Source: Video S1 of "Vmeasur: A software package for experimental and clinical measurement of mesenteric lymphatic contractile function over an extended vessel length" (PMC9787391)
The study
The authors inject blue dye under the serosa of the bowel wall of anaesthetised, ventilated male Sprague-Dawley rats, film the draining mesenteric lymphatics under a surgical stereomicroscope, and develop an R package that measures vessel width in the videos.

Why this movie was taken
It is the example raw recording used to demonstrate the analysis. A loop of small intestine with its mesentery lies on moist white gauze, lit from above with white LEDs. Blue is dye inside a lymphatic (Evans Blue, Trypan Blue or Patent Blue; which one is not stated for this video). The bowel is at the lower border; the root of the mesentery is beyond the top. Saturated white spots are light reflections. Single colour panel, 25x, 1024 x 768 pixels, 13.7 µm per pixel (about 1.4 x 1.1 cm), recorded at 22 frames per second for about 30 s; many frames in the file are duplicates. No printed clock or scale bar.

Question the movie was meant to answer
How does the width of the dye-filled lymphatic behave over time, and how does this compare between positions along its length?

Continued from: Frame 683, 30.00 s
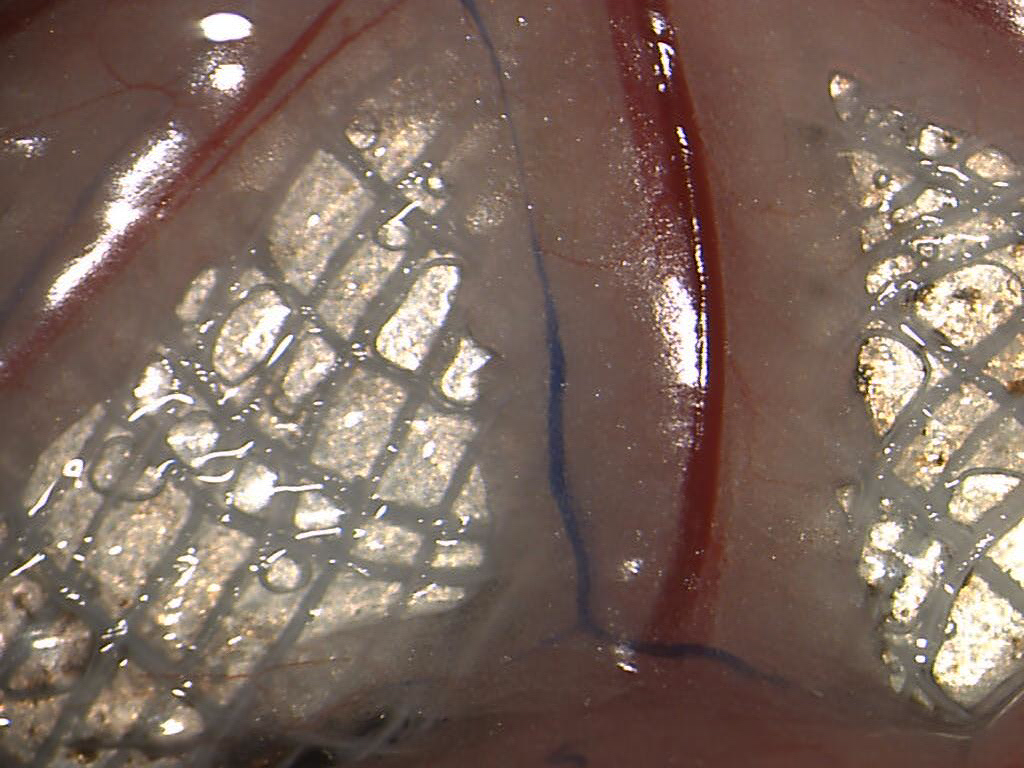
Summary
This mesenteric collecting lymphatic acts as chambers in series that fill and squeeze on different schedules, which would move dyed lymph from the bowel toward the mesenteric root. Flow direction itself is not visible. The root-side lymphangions begin narrow at 0 s, start refilling near 0.6 s, and then contract with onsets near 3.2, 8.8, 14.9, 21.2 and 28.9 s, 9-10 times per minute. Each completed systole takes the lumen from about 125-185 µm to a thread, which stays nearly empty for a second or so before refilling near 6, 12, 18 and 24 s; the fifth is still under way at 30 s. Each contraction starts midway along the root side and reaches both ends within about half a second. The middle stretch stays full through most of them but narrows by about a quarter after the third, when narrowing continues down to the bowel side. The bowel-side segment is emptiest near 9 s, alone, and near 19.5 s, as part of that sequence. Blood vessels of constant width argue against a general change in the tissue. Calcium-driven muscle contraction and one-way valves are known from other work and are not seen here.

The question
The movie largely answers the question. Over time, lumen width cycles on the root side with intervals that lengthen from 5.6 to about 7.5 s; the last follows the slowest refilling. Between positions it differs strongly: the root side is a thread at 0, 22.70 and 30.00 s but broad at 8.45 and 28.42 s, while the middle changes by only about a quarter. At 8.45 s the bowel-side segment is thin while the root side is full; at 22.70 s the reverse holds. Positions therefore do not usually contract together. Contraction does travel in sequence within the root side, and once along almost the whole visible vessel, from 15.4 s midway on the root side to about 18.4 s near the bowel. With one such event seen in full, how often this happens stays open. Widths are of the dyed lumen, not the wall, and blur makes the thinnest values upper limits.

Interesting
In all five systoles the same midway part narrows first and the two ends follow, and in the refillings after the first it fills last. A fixed pacemaker there would send excitation both ways; conduction in either direction is known in rat mesenteric lymphatics (PMC12148206). The order is convincing, the pacemaker probable, since lymph displaced into the ends could delay their narrowing. Calcium imaging at several positions would test it.

Root-side narrowing usually stops at a bulge, but after the third systole it passes through and moves bowelward. The middle was also slimming at the start of the movie, perhaps the end of an earlier such wave. A valve with weak electrical coupling might pass only some beats; independent slow pacemakers or drainage into the relaxing root side are alternatives. Confidence is moderate with one complete event. Longer recordings with calcium imaging and pressures on both sides of the bulge would separate them.

The bowel-side segment also empties near 9 s without a preceding wave through the middle. It may have its own pacemaker, or gut movement may squeeze it. Confidence is low with one event. Recordings tracking bowel motion, before and after blocking gut motility, would help.

